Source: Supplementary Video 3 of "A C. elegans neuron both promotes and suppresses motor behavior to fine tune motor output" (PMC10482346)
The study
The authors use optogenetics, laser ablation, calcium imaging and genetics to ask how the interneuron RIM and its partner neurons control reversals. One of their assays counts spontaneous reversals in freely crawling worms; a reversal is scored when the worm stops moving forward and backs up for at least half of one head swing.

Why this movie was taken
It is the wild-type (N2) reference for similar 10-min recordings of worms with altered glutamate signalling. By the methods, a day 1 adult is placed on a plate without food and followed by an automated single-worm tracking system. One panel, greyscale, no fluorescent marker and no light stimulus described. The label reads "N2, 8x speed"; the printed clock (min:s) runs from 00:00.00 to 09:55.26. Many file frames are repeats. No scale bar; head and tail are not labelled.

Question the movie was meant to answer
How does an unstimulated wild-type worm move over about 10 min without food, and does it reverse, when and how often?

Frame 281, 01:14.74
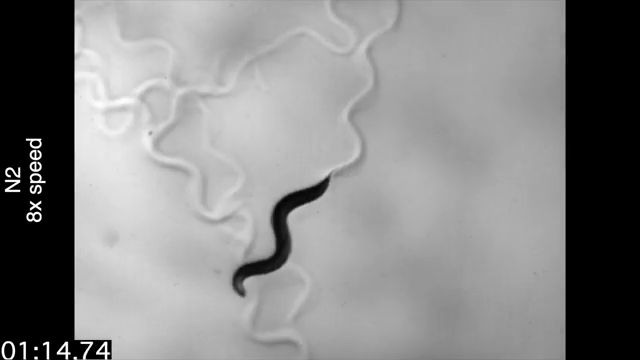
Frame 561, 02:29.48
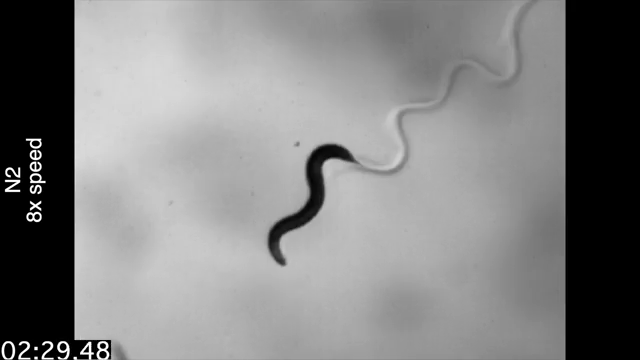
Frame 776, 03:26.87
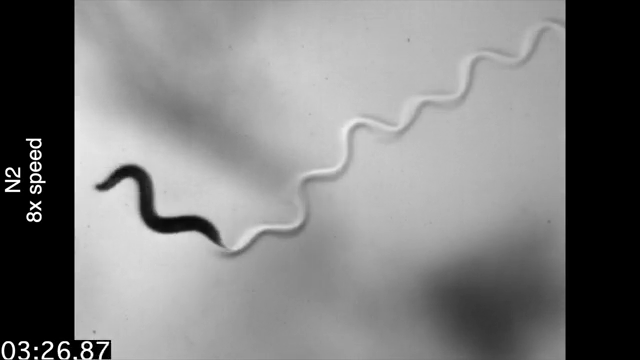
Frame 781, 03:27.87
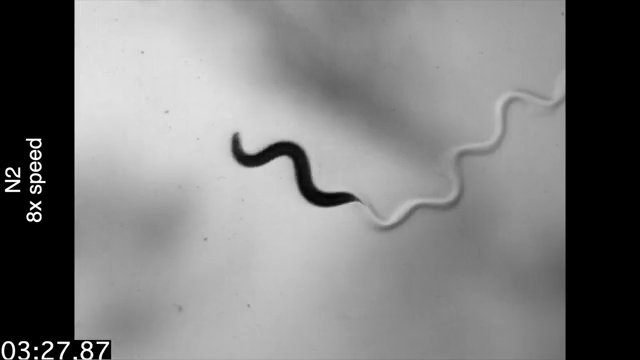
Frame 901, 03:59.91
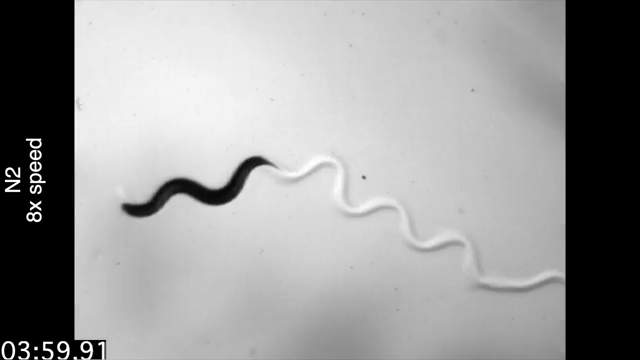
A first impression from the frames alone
Course changes are mostly to the same side, adding up to more than one full clockwise rotation. Seen in the field, assuming the tracker does not rotate the view: heading goes from down-right (01:42) to down-left (02:15), left (03:06), up-left (03:27), up (04:48), up-right (04:57), right (05:56), down (06:23) and left (07:04). It again goes up (08:46), then right and down (09:21). The head curls at 05:11 and 08:52 and the head bend at 04:41 go to the same side. Exceptions include about 01:20-01:25 and the turn after the 04:58 reversal. Established: a worm crawls on its side, so one turning hand means one dorsal or ventral side unless it rolls over, and omega turns are usually ventral. Inference: a lasting dorsoventral bias in head and neck drive (SMD, RIV or RMD), or a body asymmetry, could bend runs and post-reversal exits alike and would explain the closed loop. Fewer than about 20 turns in one animal may also give this by chance.

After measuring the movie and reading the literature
Each worm's tight turns go one way
This worm wound clockwise by about four and a half rotations in ten minutes, mainly because all nine of its tight coils curled to the same side, as expected if worms coil towards the belly.

Two tests the claim needs are missing or came out against it. I could not identify the belly side, and forward runs show no significant bias.

A worm on agar lies on its side, so all its bending is toward belly or back. If it favours one, an observer sees it turn mostly one way. The first reader suspected this and proposed a lasting bias that bends runs and post-reversal exits alike.

The observation holds and is understated. With stage motion removed by background registration and head and tail followed through each coil, the body axis turned about 1628 degrees clockwise in ten minutes, four and a half rotations. Old tracks overlay by translation, so the view does not rotate.

Most of this comes from deep coils after reversals. In nine of nine the head curls clockwise, and about three quarters of the rotation falls in coil windows. Of 21 reversal events, 16 are clockwise and five are not; exits without a coil go both ways. Strict forward runs add only 166 degrees in 317 seconds, with 13 of 25 blocks clockwise (p=0.41).

The other movies are the useful control. Coils were clockwise in 11 of 11 in the RIM::eat-4(RNAi) animal, anticlockwise in 9 of 9 in the avr-14 animal, and clockwise in all six displayed from the rescue animal. The hand is fixed within each of four animals and is not the same in all. That is what a body-side rule predicts when animals lie on either side, and it argues against camera, tracker or lighting bias.

This is established biology. Deep omega and delta coils are ventral (PMC5030097), and later work states an intrinsic ventral bias and notes that the ventral side may face either way (PMC13246447). Winding also overstates navigational bias: a delta coil winds ventrally yet leaves the worm pointing dorsally. The source paper counts reversals; none of the figures I opened (1, 3, 5 and S4) plots turn direction.

The reader's mechanism is therefore partly supported: coil direction is biased, runs are not shown to be. An apparent drift outside coils (pooled p=0.001) did not survive removal of shallow reversals; 0 of 3 animals is significant, although all three means lie on the coil side. Neurons were not tested.

Verdict: real and ordinary, seen in four animals of four genotypes, one of them wild type.

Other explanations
(1) A lasting dorsoventral drive or body asymmetry that also bends runs (about 20%). The strict test came out against it: forward-run blocks are 6.5 +/- 7.7 (N2, p=0.41), 13.0 +/- 7.2 (eat-4(RNAi), p=0.10) and 10.0 +/- 8.2 deg (avr-14, p=0.24), significant in 0 of 3 animals. For it: all 3 means lie on that animal's coil side, and with shallow post-reversal turns left in, pooled 20 s blocks give 16.6 +/- 4.9 deg, p=0.001; but blocks are not independent and 3 of 3 animals alone gives p=0.25.
(2) Chance: under 2% for the coils (9/9, 11/11, 9/9, 6/6); for this animal's runs chance remains adequate.
(3) Rotating, spliced or mirrored view: under 2%; background registers by translation and the avr-14 animal has the opposite hand.
(4) Gradient, light or plate tilt: under 5%; same-hand coils begin from many headings. Not tested directly.

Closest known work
PMC5030097 (Broekmans 2016; opened), the nearest: foraging N2 off food; deep coils are ventral; omega turns reorient ventrally, delta turns over-turn through the ventral side to end dorsal, at similar rates; shallow turns go both ways. Same: all coils wind one way and shallow exits are mixed. Differs: 12 worms with signed ventral side; it argues for little navigational bias. Left as new here: only the 4.5-rotation figure for one animal, which is an expected consequence.
PMC13246447 (2026; opened in passages): states an intrinsic ventral turning bias, and that animals lie with the ventral side on either the observer's right or left; names SMDV, RMDV, RIV and SAAV. Covers the reader's mechanism for post-reversal turns.
PMC3818405 (Peliti 2013; opened in passages): directional persistence off food; no hand of run curving found in what I read.
PMC3614513 (abstract only): tyramine and SER-2 give the tight ventral turn in escape.
PMC3531390 (abstract only): male motor handedness, another behaviour.

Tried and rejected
A drift in runs looked significant when only coil windows were removed (N2 p=0.025, avr-14 p=0.034, eat-4(RNAi) p=0.49). Removing shallow reversals and their exits abolished it (p=0.41, 0.24, 0.10), so I do not claim it.
First segmentation lost the worm to dark blobs at 745-777, 1397-1457 and 2089-2097; re-segmented, with 1397, 1401 and 1413 excluded. End width did not identify the head. Automatic head labels were wrong after coils at 1217-1261, 1641-1665 and from 1925, and were flipped using enlarged frames. In the other movies rotation was taken modulo 180, immune to head-tail swaps.
Vulva search by straightening and averaging failed; right-left profiles of three movie thirds correlate (r 0.68-0.82), but edge recentring may cause this, so it is not evidence against rolling.
Video 6: only 16 of 22 candidate groups were displayed, 6 being coils, one (1288) less clear.
Reversal length against turn size: rho 0.15, p=0.51. Searches for a published hand of run curving gave no direct hit, which is weak evidence.

